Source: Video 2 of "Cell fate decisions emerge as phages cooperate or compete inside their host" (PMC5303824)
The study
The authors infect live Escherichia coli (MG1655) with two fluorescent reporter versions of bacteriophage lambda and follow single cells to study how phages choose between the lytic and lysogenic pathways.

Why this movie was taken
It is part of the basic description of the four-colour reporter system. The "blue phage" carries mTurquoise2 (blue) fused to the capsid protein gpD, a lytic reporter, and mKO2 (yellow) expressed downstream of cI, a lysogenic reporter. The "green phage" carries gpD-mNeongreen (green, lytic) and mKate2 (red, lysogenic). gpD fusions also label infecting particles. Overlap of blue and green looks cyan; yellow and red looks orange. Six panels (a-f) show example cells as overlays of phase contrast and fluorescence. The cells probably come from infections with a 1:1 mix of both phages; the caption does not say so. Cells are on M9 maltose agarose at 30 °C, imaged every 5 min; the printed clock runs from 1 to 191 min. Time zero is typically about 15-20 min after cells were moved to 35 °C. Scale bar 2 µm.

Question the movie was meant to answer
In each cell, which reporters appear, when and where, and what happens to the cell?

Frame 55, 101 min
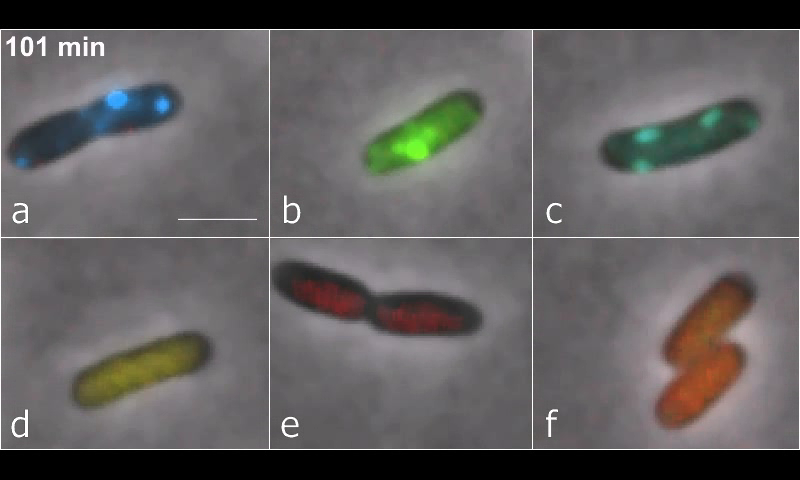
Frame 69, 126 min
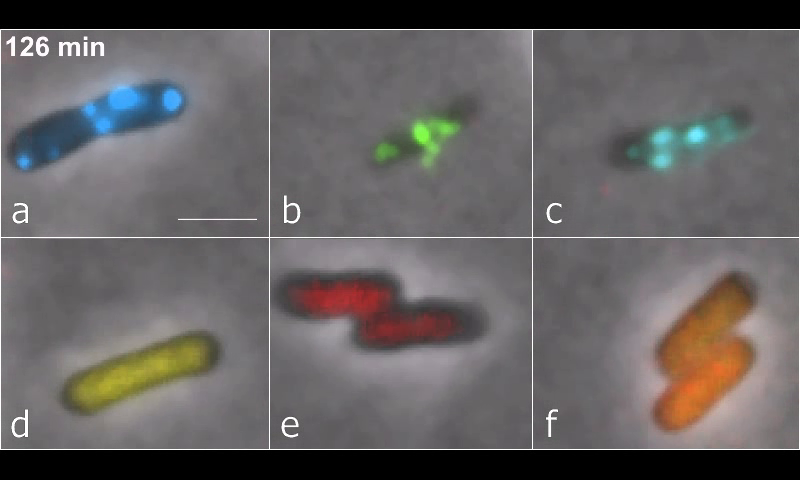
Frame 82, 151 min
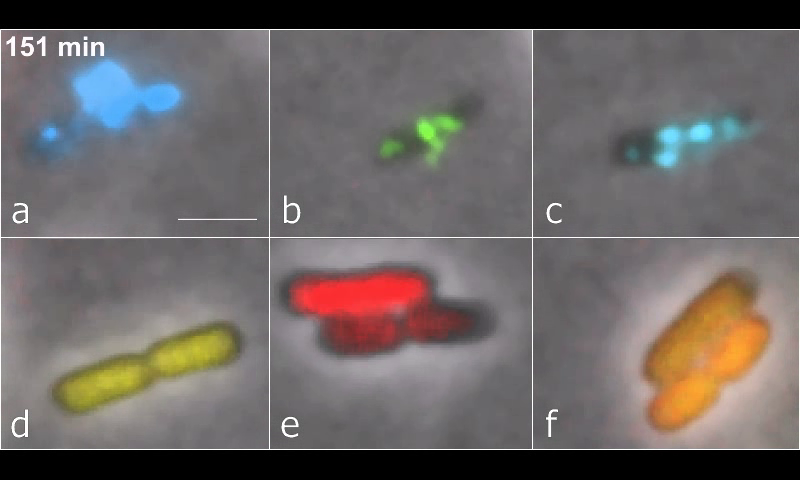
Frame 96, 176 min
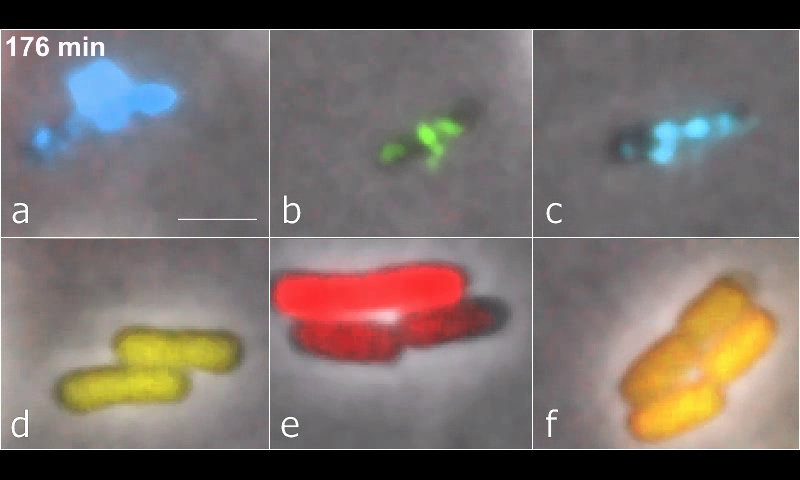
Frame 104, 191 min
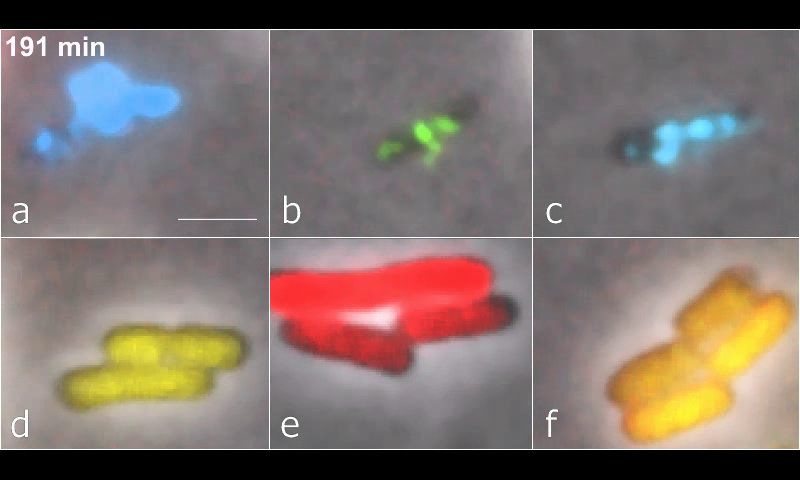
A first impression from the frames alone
Inheritance looks unequal for the green phage's lysogenic reporter but equal for the blue phage's. Seen: in f, mKate2 is similar in both halves at 51 min, then one daughter is lower from about 81-101 min while mKO2 rises equally in both. e's daughters also split in mKate2, whereas d's share mKO2 evenly. Having both reporters in one cell makes f an internal control against differences in cell size, focus or general expression. Inference: each phage's active genomes may partition independently, with the blue phage already stably inherited, for example integrated before replication of the locus, and the green phage not. A property of the mKate2 reporter itself is an alternative. There are only three lineages, and late mKate2 is clipped in f.

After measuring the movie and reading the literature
Virus gene reporters differ between sister bacteria
In the few infected bacteria that could be followed through division, daughters often differed in how strongly they expressed a virus's dormancy reporter; this was seen for the red reporter in 4 of 5 families and for the yellow one in 3 of 6, so the proposed rule that only one virus is unevenly inherited is not supported.

What cannot be tested comes first: these are display overlays without separate channels for dividing lysogens, without labelled phage DNA and without swapped reporters. Genome partition and integration are therefore not observed.

Once lysogeny is stable, both daughters should carry the prophage. The first reader saw unequal mKate2 (green phage) but equal mKO2 (blue phage) in sisters, and inferred that only the blue phage was stably inherited.

The mKate2 part is there. In mixed cell f the lower/upper ratio goes from 0.69 at 51 min to about 1.8 at 126-131 min, before red clips. In pure-red cell e the left daughter goes from equal at 101 min to 2.54 times her sister at 146 min. Pure-yellow d stays even within about 6% after division. The change of sign argues for different synthesis after division rather than uneven sharing of old protein, although maturation and focus are not excluded.

The mKO2 part holds only for a time. At 101 min one method gives 1.25 and the other 0.97. Both then favour the lower daughter, and the first reaches 1.61 at 191 min in a channel that does not clip.

Counting Movie 1 as well, mKate2 is unequal in 4 of 5 usable lineages and mKO2 in 3 of 6. This breaks 'equal for the blue phage' but is too small to exclude a difference in degree. Pure-yellow A differs at onset and evens out; E is nearly even. In B one sister turns orange and three descendants of the other stay near zero at frame 145, but red is clipped, so green lytic signal could contribute. In C mKate2 is 1.6 times higher in one sister and mKO2 about 1.3 times more concentrated in the other, though total mKO2 is nearly equal.

Fig. 1g adds that f's mother was already constricted, with one particle on one half and two on the other. Particle position matches the brighter sister in 2 of 3 readable lineages (f, B); e goes the other way. Uneven dose or partition of few genomes plus expression noise is the best account, by inference.

I found no sister comparison in the text and supplement passages read or in Figs 1 and 6; other figures were not viewed. Nearest precedent is P22, whose episome passes to one daughter before integration, and lambda's early copies are known to separate. What remains is a weak lead, separate distribution of two phages in 2 of 4 mixed lineages, needing raw channels and many labelled pairs.

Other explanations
1. First reader's rule (blue stable and even, green uneven): under 10%. For: d even, A evens out, f's mKO2 near equal at 101 min by one method, mKate2 uneven in 4 of 5 against mKO2 3 of 6. Against: f late, B and C; authors find similar wins, 45 blue and 41 green.
2. General expression, growth or focus difference between sisters: about 20%. For: in f both reporters favour one daughter; e's abrupt step at 106 min. Against: in C the reporters favour different sisters in concentration.
3. mKate2 reporter property (maturation, threshold): about 5% as main cause. mKate2 is seen first in f and C, but mKO2 also differs.
4. Display artefact: about 5% for the main-movie mKate2 split. It precedes clipping in f and agrees under two blend models; authors' yellow-to-red crosstalk is 5%. For Movie 1 B it is larger: red is clipped there (0.98 and 0.83 of pixels), so orange could include green lytic signal as well as mKO2.
5. In e, a special late event in the left daughter, which does not visibly divide by 191 min while its sister does: possible, one cell, untested.

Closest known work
Nearest: PMC4697819 (opened by passages), P22 in Salmonella. A polar episome goes to one daughter before integration; the sister is phage-free. Same: unequal inheritance before stable lysogeny. Differs: DNA was labelled there, and most sisters here express the reporters to different degrees.
PMC5300877 (opened by passages), lambda: the first two DNA copies separate in 71% of 330 single infections; the authors state that not all E. coli DNA copies need receive a prophage. A plausible cause; no sister reporter comparison in the passages read.
PMC7393140 (opened by passages), lambda: unequal separate phage compartments within a cell; no lysogenic daughter comparison in the passages read.
PMC3573128 (abstract only): P22 carrier state.
PMC5303824: source, opened.
Left as new: only the two-reporter comparison between lambda sisters, in a handful of lineages.

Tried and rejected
R-G in f after about 141 min and e after about 146 min (clipped). Movie 1 D (0.7-0.9 clipped) excluded. A: onset 13.2 against 5.8 at frame 92, then 125.6/126.3 at frame 120, so not a lasting inequality. E: mKate2 65.8/64.7, mKO2 38.9/47.9 at frame 176 and 35.1/36.4 at frame 160; counted as near-even. B: five-pixel-radius discs at two frames only; at frame 179 individual descendants were not tracked and one neighbour reads 21.5, glow or real. Going against my reading: f mKO2 0.97 at 101 min by axis sampling; C total mKO2 near equal; B mKate2 converging; e's particle at the opposite pole; f's two reporters favouring the same daughter. Searches covered open titles and abstracts only.

